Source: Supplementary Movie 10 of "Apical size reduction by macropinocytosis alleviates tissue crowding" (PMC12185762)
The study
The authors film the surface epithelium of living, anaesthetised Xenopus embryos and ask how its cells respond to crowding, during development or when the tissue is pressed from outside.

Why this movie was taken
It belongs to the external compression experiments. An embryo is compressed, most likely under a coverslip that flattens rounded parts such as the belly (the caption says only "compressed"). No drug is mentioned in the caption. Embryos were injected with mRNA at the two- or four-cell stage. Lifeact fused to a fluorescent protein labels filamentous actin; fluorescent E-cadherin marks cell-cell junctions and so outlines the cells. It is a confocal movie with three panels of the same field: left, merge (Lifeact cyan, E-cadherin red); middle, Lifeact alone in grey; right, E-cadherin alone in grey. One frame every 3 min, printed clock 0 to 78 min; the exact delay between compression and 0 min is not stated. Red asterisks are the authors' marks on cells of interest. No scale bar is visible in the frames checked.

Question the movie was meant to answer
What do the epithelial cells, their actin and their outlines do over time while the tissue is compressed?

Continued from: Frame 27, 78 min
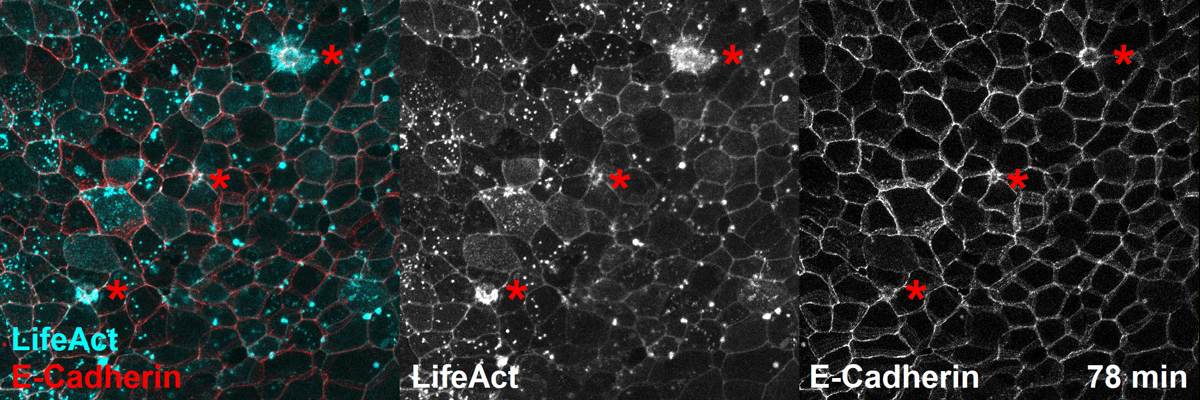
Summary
The embryonic epidermis is an E-cadherin-sealed sheet whose cells assemble actin inside their own outlines and, occasionally, lose a whole cell from the surface. At 0 min many cells already held Lifeact rings or patches. These came in two bursts: about 24 large structures at 0 min, about 50 at 21 min, just over 20 by 36–45 min, nearly 40 at 51–57 min and 22 by 78 min. The faster rings closed and lost most of their actin within about 6 min, while one stayed open for at least 45 min before closing at 57 min. Some cells, including the speckled central one, repeated the process. This fits macropinocytic cups closing around apical membrane and fluid, though uptake was never seen here; in uncompressed embryos from the same study similar rings leave dextran inside the cell. Small puncta rose as the first burst fell and were most numerous at 75–78 min.

Three cells left the surface, the ones the authors' caption marks as extrusions. The first contracted by 33 min. The second, probably multiciliated, lost nearly half its apical area between 6 and 42 min, then collapsed by 48 min. The third rounded at 63 min and contracted by 66 min. Each then resolved slowly and remained visible at 78 min, while neighbours converged without visible gaps.

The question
The movie answers this partly. It clearly shows intracellular actin rings assembling and clearing while cells keep their neighbours (0, 9 and 27 min, with intervening frames). Most apical outlines also last: the median area at 78 min is 97% of that at 9 min, but about a quarter of traceable cells changed by more than 20%, some shrinking and some growing. It also shows three cells gaining an actin border and their E-cadherin outlines contracting to small rings (27–33, 42–48 and 60–69 min). All three sites persist at 78 min. The movie does not show membrane or fluid uptake, whether the cells leave outward or inward, or whether compression is the cause: there is no uncompressed control in it, no depth view and no frame known to precede compression. A second compressed embryo from the study starts with few rings, peaks at about 45–50 min and quietens by 87 min, so rise and decline can recur, but its clock need not match this one.

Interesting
First, ring activity sweeps and returns. The side most active at 0 min was almost silent at 6 min, when the opposite side and centre were busy, and was active again by 15–21 min. The first cells to restart there had not held rings at 0–3 min; earlier hosts rejoined from about 15 min. This could reflect shifting pressure or cell-to-cell signalling, with a pause before a cell can repeat. I am fairly sure of the shift, because junctions were in view at 6 min, less of its cause. Controlled compression with z-stacks and calcium imaging could test it.

Second, cell loss does not simply follow ring cycling. The second cell began narrowing and gaining apical actin within the first 15 min, during the first burst, about 30 min before it collapsed. Macropinocytosis and extrusion may be parallel responses to crowding rather than first and second resorts. This is speculative with three cells. Blocking macropinocytosis, with dextran uptake as readout, should increase extrusion if the two share the load.

Third, collapse takes minutes, yet a small E-cadherin ring with a dark centre remains almost unchanged for nearly 30 min in the second cell. Slow junction removal could keep the barrier sealed. Inward loss is also possible: remnants of inwardly extruded multiciliated cells stay visible for at least 400 min in older Xenopus embryos [PMC10482390]. I am fairly sure of the persistence, not its function. Cross-sections, ZO-1 imaging and a permeability tracer could test it.

